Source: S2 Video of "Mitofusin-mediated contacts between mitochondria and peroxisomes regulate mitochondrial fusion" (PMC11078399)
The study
The authors ask whether the yeast mitofusin Fzo1, a large GTPase of the mitochondrial outer membrane, acts in contacts between peroxisomes and mitochondria, how fatty acid desaturation affects this, and what it means for mitochondrial shape and dynamics. They vary the desaturase Ole1 and delete metabolic genes.

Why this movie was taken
It is an example of the time-lapse recordings used to score mitochondrial dynamics in live Saccharomyces cerevisiae grown in dextrose medium at 30 °C. The green signal is OM45-GFP, a genomically tagged mitochondrial outer membrane protein. The caption does not give the full genotype; the matching figure names an OM45-GFP strain, MCY1936. Structured illumination microscopy, resolution about 120 nm; single panel; one image every 10 s for 1 min in total, played at 1 image per second, so images may be repeated in the file. Scale bar 1 µm. A yellow arrow marks a site chosen by the authors.

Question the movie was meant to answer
Do the shape and connections of the mitochondria change over about a minute, and if so, where and how?

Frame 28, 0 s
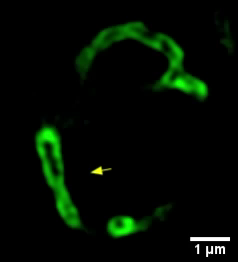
Budding yeast keeps its mitochondria as a few branched tubules beneath the cell cortex, and their shape depends on a balance between fusion and division. From other work, Fzo1 docks and fuses outer membranes, Mgm1 fuses inner membranes, and the dynamin Dnm1, recruited through Fis1 and adaptors, constricts and cuts tubules, often where the endoplasmic reticulum has already squeezed them (PMC3654434). Actin-based transport and cortical anchors move and hold them. This study asks whether Fzo1 also joins mitochondria to peroxisomes; the recording tests how far mitochondrial shape and connections change within a minute.

OM45-GFP reports the outer membrane only, so tubules appear as paired walls around an unlabelled interior, and peroxisomes and the cell edge are unseen. At the start the mitochondria lie in peripheral arcs, probably following the cortex. One long tubule curves around and forks near one end. Beside the arrow, a separate-looking mitochondrion about 2.7 µm long has a wide part with an open interior, then a waist about 0.27 µm across where its walls converge, then a second wider part. That waist could be a site of coming division, a twist or a passing constriction; one frame cannot decide. From its lower end a faint extension points toward a nearby ring with a faint tail, about 0.5 µm away. The ring is probably a tubule turning through the focal plane, so apparent gaps may hide connections above or below.

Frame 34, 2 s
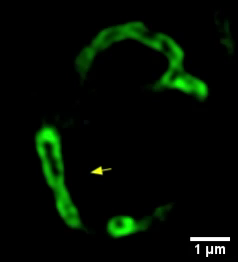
The mitochondria show no change over this interval: the waist beside the arrow, the fork on the long tubule and the ring with its tail all keep the same shape and position. Because the microscope took one image every 10 s, this is most likely the same exposure shown again, so it cannot be read as evidence that the network is stable, and it leaves open whether the waist is a division site, a twist or a passing constriction. The next distinct exposure is the first real test. A waist that narrows and parts would favour division, whereas one that slides or reopens would favour a twist or passing constriction.

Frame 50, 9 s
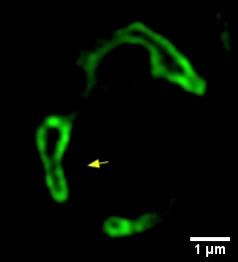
The mitochondria have reshaped substantially, probably over a single 10 s acquisition step, without a clear division. Beside the arrow, the mitochondrion shortens from about 2.7 to 2.2 µm as its lower end draws back, while its upper part becomes shorter and wider. The waist partly reopens, from about 0.27 to 0.42 µm across, so the lower part is now a nearly even tubule with a clearer interior and two distinguishable walls where the waist had been. This weakens the case for imminent scission and favours a reversible or movable constriction, or a twist that has relaxed. Membrane tension, actin-based pulling or a tilt in depth could each contribute. The lower end also loses its faint extension toward the ring, and the gap between them grows from about 0.5 to 1.1 µm, so any link there has parted or left focus.

The long tubule's former fork is now a broad loop around an unlabelled space. Either one mitochondrion has flattened and widened or two branches have separated; fusion is not established. The ring's tail is brighter and more continuous close to the ring, supporting a tubule passing through focus.

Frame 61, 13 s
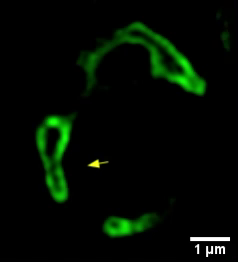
The mitochondria do not visibly change over this interval: the waist beside the arrow stays joined, and the loop on the long tubule and the ring with its tail keep their outlines. This is most likely the same 10 s exposure held on screen, so it says nothing about whether the waist is stable or whether a Dnm1 ring is working there.

The held image does qualify how separate the arrowed mitochondrion is. From its upper end a faint outer-membrane extension points toward the fading end of the long tubule, about 0.5 µm away. The two may be one tubule dipping out of focus between them, or neighbours lying along the same stretch of cortex. If they are continuous, a cut at the waist would release only the lower part from a larger network. If they are not, it would split an already isolated mitochondrion in two. The next new exposure could help decide, if that gap fills or widens.

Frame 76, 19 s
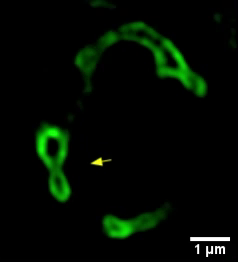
The arrowed mitochondrion is tightening at its waist, which makes division more plausible than it looked at 9 s. The neck narrows from about 0.42 to 0.32 µm across and its paired outer membranes merge into one band, while both sides round up into a figure of eight. A lumen too narrow to resolve at about 120 nm could remain, so the parts are still joined and scission is not shown. In other work the endoplasmic reticulum squeezes a mitochondrion before Dnm1 coils around it (PMC3654434), so either could be at work here, but neither is labelled, and a twist could also bring the walls together. The neck lies about 0.8 µm from the lower end, within the stretch that was already narrowest at 9 s, so it need not have slid.

The upper end has drawn back about 0.2 µm and lost its faint extension. Dim OM45-GFP spots now dot the path to the long tubule, hinting at a thin or out-of-focus link without proving one. The long tubule's loop has narrowed and its fading end looks beaded, while the ring's tail extends farther, consistent with tubules bending or shifting through focus.

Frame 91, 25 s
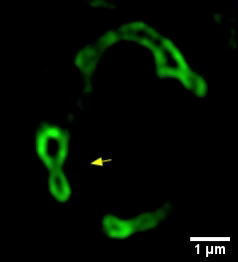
The mitochondria show no change over this interval: the arrowed figure of eight, its waist, the loop on the long tubule and the dim spots between them all hold their outlines. This is most likely the 20 s exposure held on screen, so it does not show that the constriction has stalled or stabilised.

The held image does show that the waist is no brighter than the walls on either side, and looks slightly dimmer. Two full-thickness walls crossing in a twist might be expected to add their OM45-GFP signal, so this leans weakly towards a neck, though a neck dipping out of focus would also dim. In other work, yeast Dnm1 assembles into spirals roughly 100 nm across. The waist here still spans about 0.3 µm, more than the roughly 0.2 µm over which a single wall is blurred, so it is probably not yet squeezed to that size. The next new exposure should show whether the neck narrows, parts or reopens.

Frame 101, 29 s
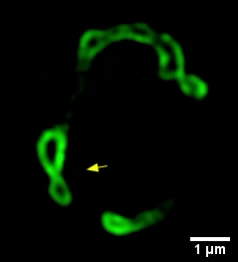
The arrowed mitochondrion is still joined 10 s after its waist tightened, so the constriction persists into a new exposure without scission. The waist narrows only a little, to about 0.27 µm, and stays about 0.8 µm from the free end, while the upper part lengthens into a teardrop; the squeezed site is therefore holding its place rather than sliding. One upper wall now runs almost straight across the waist into the opposite lower wall, and the waist is brighter than the lower walls. That weakens my 25 s argument for a neck and makes a twist, or a tubule folding over itself, as plausible as constriction from outside.

The long tubule's beaded end is again a continuous double-walled tubule, so its beading was a reversible shape or focus change, not fragmentation. At its other end, beyond the loop, a second narrow neck now sets off a rounded tip, still attached. The arrowed mitochondrion's faint upper extension has returned, and dim spots still trail toward the long tubule, keeping a thin or out-of-focus link possible.

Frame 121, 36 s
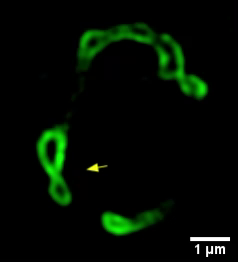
The mitochondria do not visibly change over this interval: the arrowed mitochondrion stays joined at its waist, and the long tubule keeps both its loop and its necked tip. This is most likely the 30 s exposure held on screen, so it adds no time to the constriction's measured persistence and cannot separate a Dnm1-driven neck from a twist or fold.

The held image does bear on the possible link to the long tubule. The gap between the arrowed mitochondrion's faint upper extension and the long tubule's clearly labelled end is now about 1.4 µm, against roughly 0.5 µm at 13 s, so the two ends have separated or sunk out of focus. Dim OM45-GFP spots line up across the gap, as a stretched thin tubule or one lying out of focus would. A spot also lay close to the upper end at 19 s, in almost the same place, and nothing as bright lies in the open cell interior. The row is therefore probably a real, faint mitochondrial structure, although unbroken continuity remains a guess.

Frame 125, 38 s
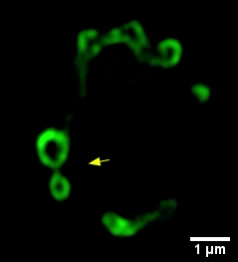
The arrowed mitochondrion has pinched to a fine neck, about 0.15 µm wide and dimmer than either side, in what is probably the 40 s exposure. Its upper part rounds into a nearly closed ring, and the crossing wall that suggested a twist at 29 s is gone, so a true constriction, probably by Dnm1, is again the better reading. A weak OM45-GFP bridge remains; near the resolution limit, it could be continuous membrane or blur between parts just severed.

A second apparent loss of connection is unmarked: the long tubule's necked tip now lies about 0.7 µm from the rest as a compact body, while the adjoining loop has become a curl. Scission at that neck followed by recoil would explain this. However, all three mitochondria give about a fifth less OM45-GFP signal than at 29 s, which may mean that some membrane has left the focal plane, so a link dipping out of focus is a serious alternative. The tubule's other end extends a faint tail toward the arrowed mitochondrion, narrowing their gap to about 0.9 µm without visible contact or fusion.

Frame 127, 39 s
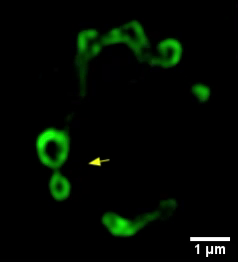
The mitochondria show no change over this interval. The arrowed mitochondrion keeps its fine neck and the compact body stays apart from the long tubule, so this is most likely the 40 s exposure held on screen. It cannot show whether the neck has been cut or is still closing.

The held image does show that the detached-looking body is small, about 0.40 by 0.28 µm, and appears filled, whereas the lower half of the arrowed mitochondrion, about 0.7 by 0.5 µm, shows an unlabelled interior. Size alone could explain that difference: each wall is blurred over about 0.2 µm, so the two walls of so narrow a body would merge. Its filled look therefore does not reveal whether it lies at the same depth as the curl, and a connecting tubule could still run out of focus between them. Persistent separation in the next exposure, especially with independent movement, would favour division.

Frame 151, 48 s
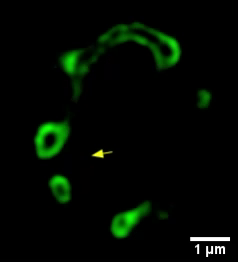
The arrowed mitochondrion has probably divided at its waist, within what is likely the single 10 s step to the 50 s exposure. The neck is gone, and about 0.4 µm separates two rounded outer-membrane outlines. Both halves still show open interiors, so they remain near focus and a hidden link is less likely. The upper half moved about 0.2 µm away while the lower barely shifted, suggesting pulling or recoil after the cut. This strongly favours a true constriction over a twist. Dnm1 probably made the cut, in other work with Atg44 acting from inside (PMC11423663), though neither is labelled.

The upper half tapers toward the long tubule's tail, now only about 0.5 µm away; if an unseen bridge joins them, division released the lower half from a larger network. The long tubule's curl has opened into a double-walled arc, so that loop was reversible, but a thin beaded strand now joins the arc to a compact far end. The compact body stays apart, its gap widened to about 0.9 µm, which favours division there too, but it is dimmer and may be leaving focus. The former ring's tail has shortened by about 0.6 µm, leaving a small spot beyond its end, either a cut-off piece or a stretch still in focus.

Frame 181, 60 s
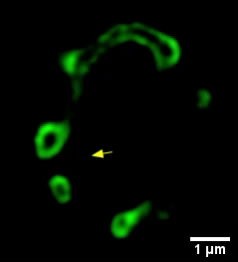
The mitochondria show no change over this interval: the two halves of the arrowed mitochondrion stay apart, with the same outlines and gap as at 48 s. This is most likely the last exposure held on screen, so the separation rests on one image. Division remains the best reading, because both halves are rounded and near focus, but quick re-fusion cannot be tested.

Taken together, the waist was present at 0 s, partly reopened by about 10 s, tightened by about 20 s and parted by about 50 s, so the final constriction lasted some 20-40 s before the probable cut. Over the same period the long tubule looped, beaded and recovered, and may have lost its tip. No fusion is shown: only a very faint OM45-GFP haze lies between the upper half and the long tubule's tail, so a link there remains a guess. With Dnm1, Fzo1 and peroxisomes unlabelled, the recording shows remodelling and probable division, but not which proteins drive them.

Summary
Yeast mitochondria are double-membrane tubules. In other work, Fzo1 and Mgm1 fuse them, Dnm1 divides them, often where the endoplasmic reticulum has squeezed them first (PMC3654434), and actin and cortical anchors move and hold them. OM45-GFP shows only the outer membrane here. The file holds six distinct exposures, presumably 10 s apart, so event times are known only to within about 10 s and nothing new appears after the 48 s image.

The arrowed mitochondrion already had a waist, about 0.27 µm across, at 0 s. By about 10 s it had shortened and its waist had reopened to about 0.42 µm. By about 20 s the waist had tightened again, to about 0.32 µm, giving a figure of eight. It remained joined at 30 s (0.27 µm), then narrowed at 40 s to a neck of about 0.15 µm, near the resolution limit. By 50 s two rounded bodies lay about 0.4 µm apart, so it had probably divided.

Meanwhile the long tubule turned its fork into a loop, beaded at one end and recovered. Its tip was necked at 30 s and apart by 40 s, either cut off or joined out of focus. The mitochondrion that first appeared as a ring filled in its tail, then shortened it. No clear fusion appeared.

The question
Partly answered: yes, mitochondrial shape changes between successive 10 s exposures, and at least one connection is probably lost. The clearest change is at the arrow, where the mitochondrion is joined at 13 and 29 s, held by a fine neck at 38 s, and in two parts from 48 s, an image then held to the end. The authors' title card also calls this a fission event. The long tubule's tip may separate too, between 29 and 38 s, but less certainly, because all the mitochondria dim by about a fifth over the same step.

The "how" is a waist that first relaxes, then constricts and separates. The movie cannot show whether Dnm1 or the endoplasmic reticulum acted, whether Fzo1 or peroxisome contacts mattered, or whether links persist out of focus. The separation at the arrow rests on one distinct exposure, and one cell gives no rate.

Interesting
1. The final constriction persists for some 20-40 s and divides the mitochondrion unequally, leaving a lower part about 0.7 µm long. This might remove a damaged end or simply reflect where the waist formed. The asymmetry is fairly clear; its meaning is a guess. Imaging Dnm1, mitochondrial DNA and a membrane-potential dye together would test it.

2. The upper part shortens and rounds to about 0.8 by 1.0 µm before separation. Tension release, swelling or light stress could cause this. I am confident of the shape change, not its cause. Lower light doses, matrix-volume measurements and *dnm1Δ* cells would help.

3. In the last exposure, first seen at 48 s, the former ring's tail is shorter, with a small spot beyond it, and a thin beaded strand joins the long tubule's arc to a compact end. These could be further divisions, past or coming, but confidence is low because focus could explain both. Dim spots also recur between the arrowed mitochondrion and the long tubule at about 20, 30 and 40 s, possibly a thin link. Fast volumetric imaging with a photoactivated matrix marker would test continuity.

